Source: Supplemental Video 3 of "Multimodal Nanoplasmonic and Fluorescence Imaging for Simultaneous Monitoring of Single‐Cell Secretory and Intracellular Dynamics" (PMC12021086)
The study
The authors build an upright microscope that combines label-free imaging of secreted molecules on a gold nanohole sensor with four-channel fluorescence of the same live cell. Single cells sit in open-top polymer microwells (150 µm diameter) at 37 °C.

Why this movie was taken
It is one channel of a set following one B2A2 cell (IgM-producing hybridoma), stained beforehand with Hoechst (nucleus), a Golgi dye and an ATP dye. This appears to be the Hoechst channel, shown in blue. The outer white line is the cell boundary, segmented from bright-field images; the inner line is the nucleus boundary, segmented from this channel. Signal outside the cell boundary was set to zero. The dashed circle is not labelled; it probably marks the microwell edge. Single panel, 40X water-dipping objective, one frame every 15 min, clock printed from 0 to 360 min. No scale bar.

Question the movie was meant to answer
Where is the nucleus within the cell, and how do its position, size and fluorescence behave over the recording?

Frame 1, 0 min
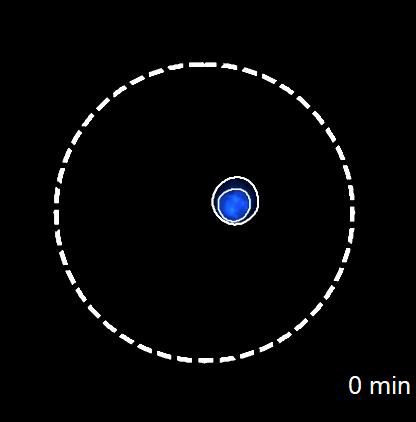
This is a single B2A2 hybridoma, a fusion of an antibody-making B-lineage cell with a myeloma cell, which combines continuous growth with secretion of IgM. In such cells, the nucleus transcribes the immunoglobulin genes, the ER folds the chains and assembles them into polymers, and the Golgi finishes their sugars before vesicles release them, all at a cost in ATP. Hoechst binds the minor groove of AT-rich DNA, so this channel follows the chromatin; secretion itself is read by the nanohole sensor.

At the start the cell is in interphase: its Hoechst signal fills one smooth, rounded nucleus with a few slightly brighter patches, probably denser chromatin, and shows no condensed chromosomes or fragments. The cell is round, as expected of a weakly adherent lymphoid cell. If the dashed circle is the 150 µm well, the cell is about 24 µm across and the nucleus about 16 µm, nearly half the projected area. The nucleus sits off-centre, almost against one side of the membrane, leaving a broad crescent of cytoplasm opposite. Plasma cells typically keep their Golgi and ER in such a space, but this channel cannot show whether that holds here. The faint signal in the crescent is probably out-of-focus nuclear light or unbound dye.

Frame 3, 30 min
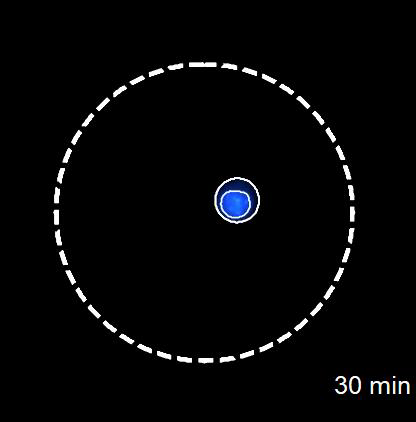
The nucleus presents a smaller profile and has come away from the membrane, while the cell stays in interphase with smooth, unfragmented chromatin. The outlined nuclear area falls by about a quarter, nearly all of it in the first 15 min, then holds steady; the cell outline loses only about a tenth, more gradually. The nucleus therefore drops from nearly half to about 40% of the projected area, and a thin strip of cytoplasm now separates it from the near membrane. Part of the fall comes from where the outline is drawn: at one fixed dim Hoechst level the stained area shrinks by only 10–15%.

Water loss could shrink both compartments, perhaps as the cell adjusts to the well, but nuclei usually scale with their cells, so it does not easily explain a larger nuclear drop. A non-spherical nucleus turning within a loosely attached cell is at least as likely. The Hoechst signal is slightly brighter and more even while its total hardly changes, so the same DNA now lies in a smaller projection; tipping and compaction would both do this. The side facing the broad crescent is now flatter, possibly pressed by organelles there.

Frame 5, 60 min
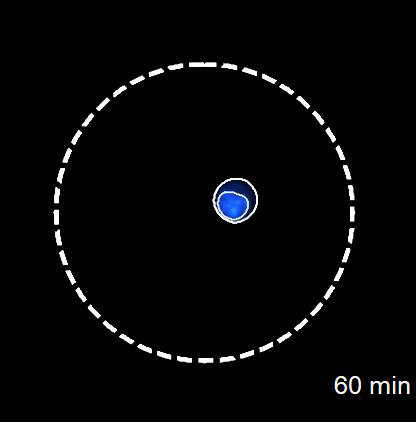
The nucleus is being reshaped and is probably turning within a cell that stays round and almost the same size. Its flattened face, toward the broad crescent of cytoplasm, tilts by 45 min and becomes a shallow dent by 60 min, while the opposite side settles back against the membrane. The face swings clockwise in both steps and the brighter Hoechst patches follow by roughly 20° in the second, which supports rotation, of the nucleus or of the whole cell, over simple focus flicker.

The dent suggests something in the crescent is indenting the nuclear envelope. In resting B cells, centrosomal actin and the LINC complex tether the centrosome to the nucleus (PMC4802043), and the Golgi often gathers around it. The companion recording of this cell that is probably the Golgi dye has its brightest signal in this crescent, along the dented face, so a Golgi-centred hollow is plausible, though contact does not prove pushing.

The nuclear profile regains almost a tenth of its area at 45 min but keeps only a few percent by 60 min. With a slightly smaller cell outline this brings it to about 43% of the cell's, so the earlier drop was not the start of steady shrinkage. The chromatin remains uncondensed and unfragmented, giving no sign of mitosis or apoptosis.

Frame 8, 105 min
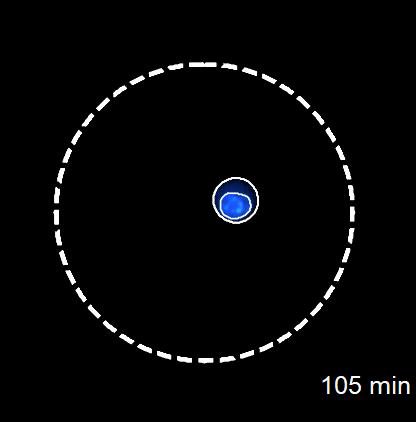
The nucleus changes shape while its chromatin turns slowly counterclockwise, opposite to the tilt before 60 min. Its tilted face is still a little steeper at 75 min, stays oblique at 90 min, then swings back to lie more squarely across the cell by 105 min. The brightest Hoechst patch meanwhile moves the same way in every step, by about 25° in all if it is the same patch, and the nucleus's off-centre position follows by about 20°. Chromatin and envelope therefore disagree at first and agree by 105 min, which points to local reshaping on top of a slow turn. Competing pulls from microtubule motors and actin could do this, as could small turns of the whole cell.

The nucleus is pressed hardest toward the membrane at 90 min, about 3.2 µm off-centre by the presumed well scale, then pulls slightly away. The dent has smoothed out, so whatever pressed on the envelope has moved, relaxed or turned out of view.

The nuclear profile returns near 40% of the cell's, as at 30 min, mostly because the cell outline grows by about 7%; the nucleus itself changes little. That favours reversible changes in shape or viewing angle over progressive shrinkage. The Hoechst-stained chromatin remains patchy but intact, consistent with continued interphase.

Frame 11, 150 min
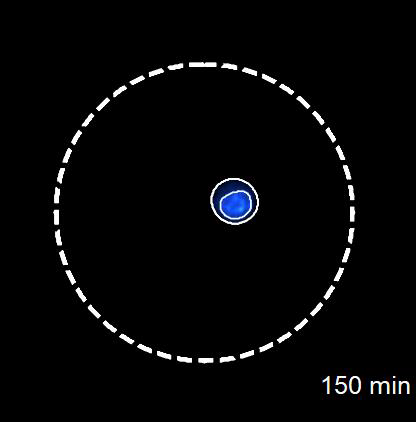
The nucleus turns counterclockwise until 135 min, then reverses. Its off-centre position swings by nearly 50° between 105 and 135 min, and the brightest Hoechst patch moves by about 40° in the same sense. By 150 min both have gone back clockwise by roughly 15–20°. Chromatin and nuclear position reverse together, and the widest part of the cytoplasm moves round with them, which favours real rotation over reshaping alone. A reversal within 15 min argues against a steady, one-way drive and would fit competing cytoskeletal pulls or a loosely attached cell rocking in place. Whether the nucleus turns with neighbouring organelles or the whole cell pivots remains open.

The flattened face loses definition as the nucleus rounds up at 120 min. The nucleus is elongated at 135 min, with an oblique face toward the broad cytoplasm that is straighter, perhaps faintly hollow, at 150 min. This flattening toward the cytoplasm's broadest part keeps an organelle cluster pressing there plausible.

The nucleus is about a third less off-centre by 120 min and stays so, with a wider strip of cytoplasm beside the near membrane. Nuclear and cell profiles grow by only a few percent, keeping their ratio near 40%. The uncondensed, intact chromatin still indicates interphase.

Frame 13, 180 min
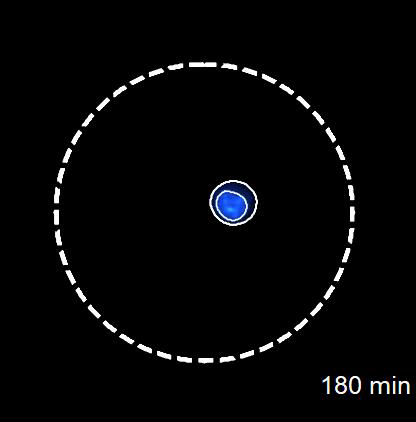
The nucleus continues the clockwise turn that began after 135 min, together with the cytoplasm around it. Its flattened face swings by roughly 25–30° in each 15 min step, about 50–60° in all. A brighter Hoechst patch on the opposite side moves in the same sense, and so do the broadest part of the cytoplasm and the nucleus's off-centre position. Internal chromatin and envelope shape moving together is strong evidence for real rotation rather than local denting. In the companion recording that is probably the Golgi dye, the brightest cytoplasm also shifts clockwise by about 40°, so organelles and nucleus turn as a unit.

The cell body meanwhile shifts only about 1 µm, if the dashed circle is the 150 µm well, and lies far from the wall. This is a turn in the plane of the sensor, about an upright axis, which rolling along the floor would not produce. The whole cell pivoting in place is therefore plausible, as is dynein turning the nucleus along with attached organelles. The face stays turned to the broadest cytoplasm, which keeps an organelle cluster there plausible. Nuclear and cell areas change little, and the chromatin still looks like interphase.

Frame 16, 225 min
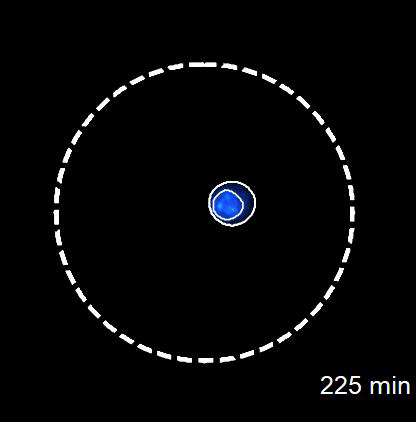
The nucleus keeps turning clockwise until 210 min, then stops turning, reshapes and settles closer to the membrane. The cell body moves a little under 1 µm by the presumed well scale. Its flattened face swings further round and is nearly upright at 210 min, and the broadest cytoplasm moves with it. A brighter Hoechst patch shifts from near the middle to the membrane side and then hardly turns between 210 and 225 min, so rotation in place remains the best explanation. The patch's displacement and the nuclear profile, briefly narrower at 210 min, suggest some turning in depth too; whether the whole cell pivots is still unresolved.

By 225 min the face has given way to a blunt corner pointing into the broad cytoplasm. That weakens the idea of an organelle cluster steadily pressing the envelope flat, though uneven cytoskeletal forces or a changed view could produce it. The nucleus is roughly a third more off-centre than at 180 min, undoing much of its earlier centring. The nuclear profile recovers, and the patchy chromatin stays uncondensed and unfragmented, consistent with interphase.

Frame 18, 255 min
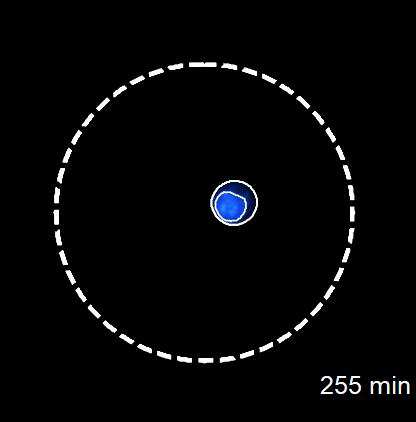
The nucleus turns back counterclockwise as it is drawn briefly into a point, reversing the earlier clockwise trend. Both happen by 240 min: its off-centre position and its Hoechst pattern each swing by about 20°, with the broad cytoplasm, while the blunt corner becomes a tapered lobe reaching into that cytoplasm. By 255 min the lobe has mostly drawn back and the orientation has held. A deformable envelope pulled by microtubule motors or squeezed by actin could do this within 15 min. The lobe is dimmer than the rest of the nucleus but clearly brighter than cytoplasm, so it probably holds DNA, in a thinner or tilted part of the nucleus; the outlined area rises by about a tenth with it.

Beside the lobe, a flat, slightly hollow face persists through both steps, again toward the broadest cytoplasm. This revives the organelle-cluster explanation I had weakened at 225 min.

The nucleus moves slightly toward the cell centre with the lobe, then presses closer to the membrane than before. The Hoechst patches change shape too, so the turn is probably not perfectly rigid. The cell body moves only about 1 µm by the presumed well scale. The chromatin remains uncondensed and unfragmented.

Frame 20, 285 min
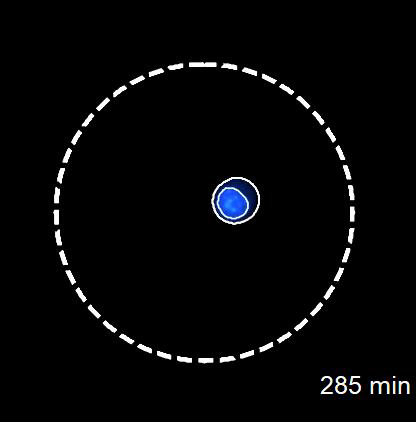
The nucleus relaxes into a smoother oval and stays on the same side of the cell. The hollow toward the broad cytoplasm is gone by 270 min and the neighbouring corner is rounding off; by 285 min that side is gently convex. Its slope steepens by perhaps 15–20°, but the nucleus's off-centre direction barely changes, so smoothing of the envelope explains this better than another turn of the whole cell.

Whatever pressed on the envelope has probably eased or turned out of view, so the hollow of 240–255 min was temporary. Elastic recoil of the lamina and chromatin once cytoskeletal force falls could do this.

Nuclear area hardly changes, while the cell profile grows by roughly 5%, possibly slight flattening or segmentation variation. The cell shifts about 1.5 µm by the presumed well scale, mostly after 270 min and roughly toward its broad cytoplasm. The nucleus moves with it, too little to call migration. The Hoechst-stained chromatin still looks like interphase.

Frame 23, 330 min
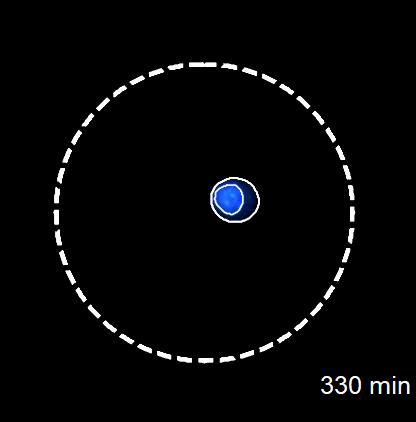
The nucleus resumes its clockwise swing and moves further off-centre. Its position around the cell shifts by about 50° in all, at 15–20° per step and slightly faster in the last. The face toward the broad cytoplasm also turns, from oblique to nearly upright. Two brighter Hoechst patches are clear at 315 and 330 min and their axis turns clockwise by roughly 20° between those times, so chromatin and nuclear position agree there; before that the patches are too blurred to follow. Rotation of a coupled nucleus and cytoplasm again fits better than reshaping alone. The cell body shows less than 1 µm of net movement by the presumed well scale, again favouring turning in place.

The nuclear face toward the broad cytoplasm is faintly hollow again at 300 min, then smooths by 315 min. The nucleus becomes about a quarter more off-centre and its tapered side nearly reaches the membrane at 330 min, perhaps displaced by cytoskeletal force or crowded by organelles opposite. Rolling in depth could produce the same view.

The nuclear profile falls by roughly 10%, to about 37% of the cell's. After earlier reversals, tilt or segmentation is as likely as volume loss. The cell itself elongates slightly along its nucleus-to-cytoplasm axis. The chromatin remains uncondensed and unfragmented.

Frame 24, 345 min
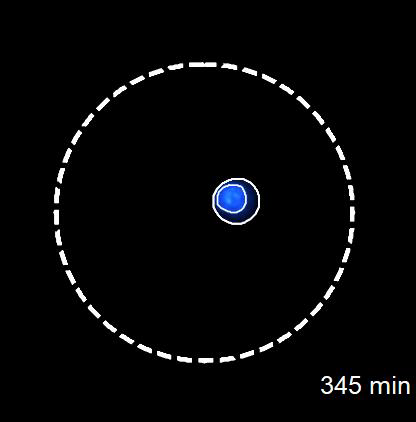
The nucleus continues its clockwise swing around the cell while the cell rounds up again. Its off-centre position shifts by about 20°, and the axis joining two slightly brighter Hoechst patches, if they are the same pair, turns in the same sense by roughly 10–15°. Chromatin and nuclear position still move together, though the chromatin now lags a little, so part of the shift may be the nucleus sliding round the cell rather than a rigid turn. The cell body moves only about 1 µm by the presumed well scale, so pivoting in place still fits, whether the whole cell turns or motors drive the nucleus inside it.

The cell loses its slight elongation with little change in area, perhaps as cortical actin tension evens out. The tapered end of the nucleus also smooths, so the earlier point was another short-lived deformation or a change of view. The nucleus is slightly less off-centre, its profile remains under 40% of the cell's, and its chromatin still looks like interphase.

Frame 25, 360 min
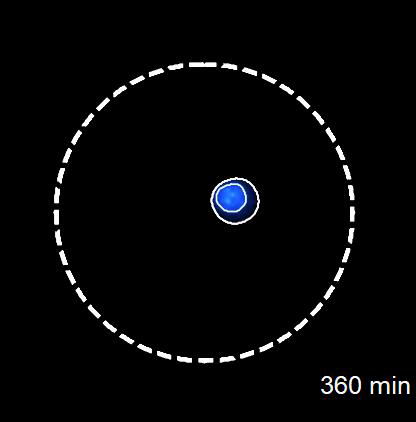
The nucleus stays off-centre and its clockwise swing slows to about 10°, within outline error, while its chromatin appears to turn the other way. The axis joining the two brighter Hoechst patches tilts counterclockwise and the patches look closer together, so the nucleus may be tipping in depth or turning within the cell. If these are the same patches, this weakens a rigid turn of the whole cell for this step. The side facing the near membrane flattens slightly, perhaps from cortical pressure, but the areas barely change and the cell shifts only about half a micrometre by the presumed well scale.

Across six hours, the nucleus remains eccentric but mobile and deformable. Its profile falls from nearly half to under 40% of the cell's, mostly in the first 15 min, and later changes are smaller and often reverse. The chromatin never condenses or fragments, so the cell shows no mitosis or apoptosis. Whether nuclear movement relates to IgM release needs the Golgi and secretion channels.

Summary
B2A2 is a hybridoma: its nucleus transcribes immunoglobulin genes, and the ER and Golgi, in the cytoplasm, assemble and finish IgM before release. Hoechst shows only the DNA, so this movie follows the nucleus and not the secretory pathway. The cell stays round and in interphase for six hours, with no chromosome condensation or fragmentation.

Between 0 and 15 min the outlined nuclear profile falls by about a quarter, then varies by about a tenth either way. The nucleus tilts slightly clockwise and is dented by 60 min, turns counterclockwise until 135 min, then turns clockwise by about 110° until 210 min, while the cell body barely moves. It pauses, goes back about 20° as a short-lived lobe appears at 240 min, and smooths by 285 min. It then swings clockwise by about 80° more and slows at the end. Cytoskeletal forces on a deformable nucleus, or pivoting of the whole cell, probably explain this.

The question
The movie answers this partly. Position is clear: the nucleus is off-centre throughout, by roughly 2–3 µm if the dashed circle is the 150 µm well. Its place around the cell shifts clockwise by about 120° net between 0 and 360 min, with reversals (compare 105, 135, 225, 285 and 360 min). Size is only projected area: by the outline it falls from nearly half of the cell's profile to under 40%, mostly by 15 min, but at a fixed Hoechst level the early fall is nearer 10–15%, so tilt, focus and segmentation contribute. Hoechst fluorescence looks slightly brighter and more even by 30 min and does not fade afterwards, while its patches move; the total displayed signal stays within about 15%. Without raw intensities or volume, neither DNA content nor compaction can be judged.

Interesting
1. The nucleus and the broad cytoplasm turn together by about 110° at 135–210 min, after turning the other way, while the cell body moves only about 1 µm per 30–45 min. The companion dye recordings of this cell turn with it, so nucleus and cytoplasm are coupled. This could be whole-cell pivoting or motor-driven rotation of nucleus and organelles. I am confident of the turning but not of its cause; the conflicting patch movement at 360 min adds doubt about a perfectly rigid turn. Surface-bound beads, faster 3D imaging and dynein or actin inhibitors would separate the two.

2. A flat or hollow nuclear face repeatedly looks toward the broad cytoplasm (60, 165–180, 240–255 and 300 min), then disappears. The recording that is probably the Golgi dye has its brightest signal on that side, which supports a centrosome–Golgi cluster lying there. Confidence that it presses on the envelope is only moderate, since tilt could imitate a dent and the signal stays when the hollow goes. A centrosome marker and 3D imaging would test it.

3. The nuclear profile falls more than the cell's in the first 15 min, with total Hoechst signal nearly unchanged. It might reflect adjustment to the well or to illumination, or simply a change of view; confidence in true shrinkage is low. Confocal volumes and controls imaged with less light or after longer settling would help.

